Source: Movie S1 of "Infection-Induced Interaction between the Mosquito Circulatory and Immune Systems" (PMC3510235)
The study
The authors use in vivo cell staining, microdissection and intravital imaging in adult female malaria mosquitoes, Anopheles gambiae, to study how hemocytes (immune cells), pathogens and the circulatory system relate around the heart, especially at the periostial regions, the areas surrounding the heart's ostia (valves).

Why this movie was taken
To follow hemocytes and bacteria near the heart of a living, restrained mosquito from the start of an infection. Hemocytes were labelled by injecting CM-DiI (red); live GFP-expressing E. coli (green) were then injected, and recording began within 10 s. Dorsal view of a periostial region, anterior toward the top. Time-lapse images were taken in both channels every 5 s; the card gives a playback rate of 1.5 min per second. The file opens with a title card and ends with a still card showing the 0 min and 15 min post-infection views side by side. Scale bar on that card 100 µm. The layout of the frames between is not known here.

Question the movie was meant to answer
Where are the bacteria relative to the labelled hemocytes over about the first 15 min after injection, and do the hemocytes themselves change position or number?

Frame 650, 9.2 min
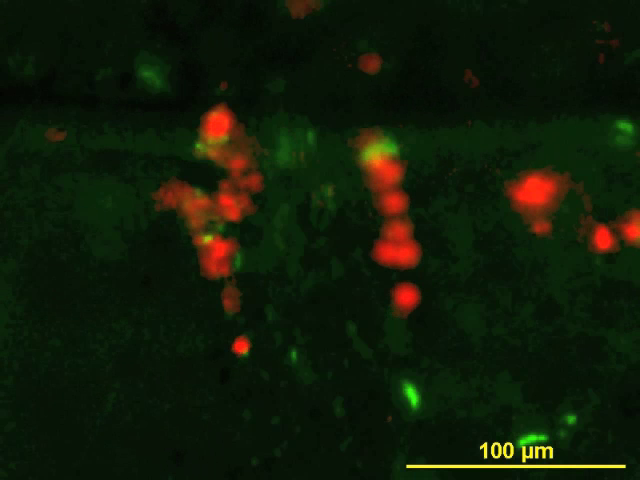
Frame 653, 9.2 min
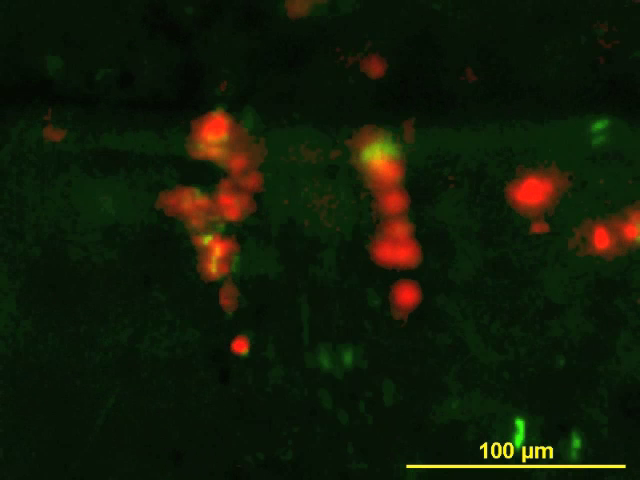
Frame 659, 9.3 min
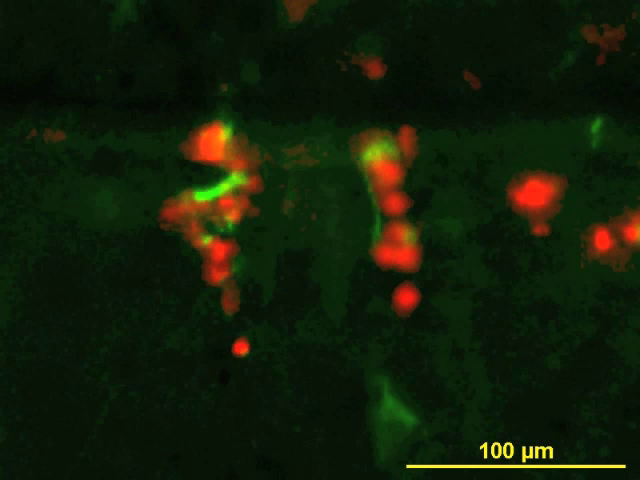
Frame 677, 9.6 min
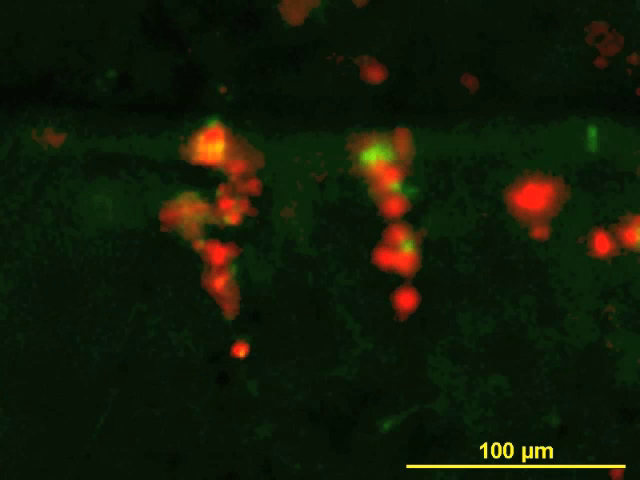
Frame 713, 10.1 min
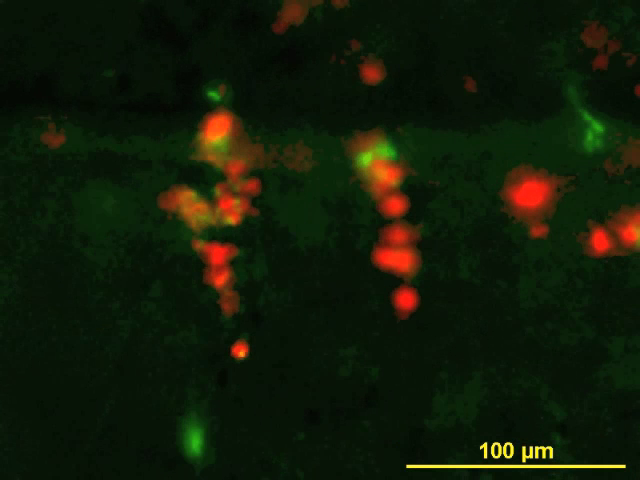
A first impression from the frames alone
GFP grows from a small anchored pair of spots into a fixed branched structure with no CM-DiI cell on it. Seen: two short GFP spots appear at about label 9.2 and merge into a rod by about 9.6. By 10.1 a larger branched signal stands there, with a thick base and a thin process toward the head, about 30 µm long in all. It then keeps almost the same form to the end of the live images. Inference: a first attached clump may have seeded capture of a larger chain. Alternatively, bacteria may line a trachea, muscle fibre or alary muscle, or an unlabelled sessile hemocyte may hold them. This would be a bacterial retention site away from the ostia and the labelled cells.

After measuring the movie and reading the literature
Two bacterial clumps snag at one lateral spot
In one living mosquito, a small clump of glowing bacteria lodged to the side of the heart about 1 minute into the recording, and 3 minutes later a larger strand lodged on the same spot and stayed for the rest of the recording, with no labelled immune cell coinciding with it.

What holds these bacteria could not be tested, and there is one structure in one animal. Movie S2, the only other movie, has no bacterial channel.

When bacteria are injected into a mosquito, resident immune cells beside the heart valves catch them within seconds; that is the message of Movie S1. The first reader noticed a green branched object well lateral to those cells and asked whether bacteria are also held elsewhere.

The object is real. The site is empty in all nine first sampled frames and in the authors' 0 min panel, then bright to the end of the live images. But it does not grow. A rod 10-12 um long arrives within one sampled interval at about 54 s, shifts about 15 um, and pivots for three minutes; the 'two spots that merge' are this rod turning, and the doublet form returns. At about 234 s, again within one interval, GFP rises about threefold and a branched strand about 35 um long is in place, covering the rod's whole footprint. No blurred precursor of the strand is seen beforehand, which argues against one clump unfolding. Its shape then barely changes and its GFP is flat for over ten minutes.

No labelled hemocyte coincides with it. The faint red inside matches bleed-through in free bacterial clumps, and the same test readily finds a dim real cell, periostial cells and a faint synthetic cell. However, a dim labelled cell sits 8-12 um from the thin tip, so the site is not remote from hemocytes. Among 11 long-lasting green regions, this one alone lacked strong red alongside; among briefer stops, several others also did.

The simplest account is that two pre-formed clumps, carried in hemolymph, snagged one after the other; clumps of comparable size drift free in the same animal. The support may be trachea, muscle, fat body, an unlabelled hemocyte or clot. That the first clump captured the second is possible, but a fixed snag point predicts the same. Step-by-step motion did not track a neighbouring hemocyte, so tissue attachment is inferred from retention only.

I found no comment on this object in the passages read; Figure 5 crops exclude it, though it is on the final card, unmarked. The paper already reports a sizeable minority of dorsal bacteria outside the periostial regions (Fig 4L), and the follow-up shows phagocytic sessile hemocytes on wall and tracheae (PMC3660217). What is added is one timed example in the first minutes: a lead for tissue-labelled z-stacks and inert beads, not evidence of a new mechanism.

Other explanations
1. Held by a CM-DiI-negative sessile hemocyte, perhaps on a thin trachea. For: sessile hemocytes sit on abdominal wall and tracheae and most phagocytose E. coli (PMC3660217); CM-DiI is lower in hemocytes full of bacteria. Against: at least 97% of perfused hemocytes label (Fig 3D); the rod pivots for 3 min; no red above bleed-through, with positive controls. About 25% as the holder. The dim labelled cell 8-12 um from the tip could still touch it by an unseen process.
2. Mechanical snag on trachea, alary or body-wall muscle, or fat body. For: pivoting, then a lodged form. Against: no co-motion; no tissue label. About 50% as the holder.
3. Sticking to clot or matrix, or clump 1 as sticky seed for clump 2. For: 88 of 88 px nested. Against: one event; a fixed snag point predicts the same. About 15-20%.
4. One clump unfolding or coming into focus at 709. Against: integrated GFP rises about 3-fold in one interval and no blur precedes it in the tip or shaft region. Display scaling could hide very faint blur. About 7%.
5. Autofluorescent bristle or trachea revealed by focus or movement. Against: absent in 9 of 9 frames and in the 0 min panel, while the lateral hemocyte moves only 1-2 px on average. Below 3%.
6. Bacterial growth in place. Against: step, then plateau. Below 1%.
7. Bacteria outside the cuticle. Not excluded by pixels; unlikely. About 3%.

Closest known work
Nearest: PMC3660217 (King & Hillyer 2013, opened in passages): sessile hemocytes on dorsal wall and trachea, most with GFP-E. coli at 24 h. Same: bacteria retained in the abdomen outside the periostial regions. Differs: fixed tissue at 24 h, bacteria in labelled cells. Left as new: one timed example in the first 15 min, arriving in two steps, without coincident labelled cell.
PMC3510235 (source, opened): same movie; non-periostial E. coli measured at 3-24 h.
PMC5027632 (opened in passages): adult hemocytes bind thin tracheae; larval tracheal tufts. Differs: cell-based.
PMC6121077 (opened in passages): hemocytes at retrograde-flow openings of the heart. Differs: heart sites, cells.
PMC8643984 (opened in passages): melanized clots with extracellular DNA on fat body, trachea and gut in Galleria at 24 h. Differs: species, hours, clots.
PMC2820530 (listing only): transglutaminase sequesters microbes into clots. Differs: Drosophila and human.

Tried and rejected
Gradual growth: rejected, step-like. Signal present from the start: rejected. 'Fixed from first attachment': rejected, about 15 um shift and turning. 'Two spots merge': rejected, reversible turning. Hidden labelled cell: none, with positive and synthetic controls. Single clump unfolding: disfavoured, no blurred precursor. Uniqueness: holds only for stops of about 60-90 s or more; shorter stops away from red cells occur. Tissue co-motion: came out negative (r 0.05, 0.19) at about 1 px steps, inconclusive and not in favour. Recruitment of the nearby red cell: 6-8 um drift with brightening could be focus; its position also goes back and forth; one cell, not claimed. Repeat in S2: no GFP channel.

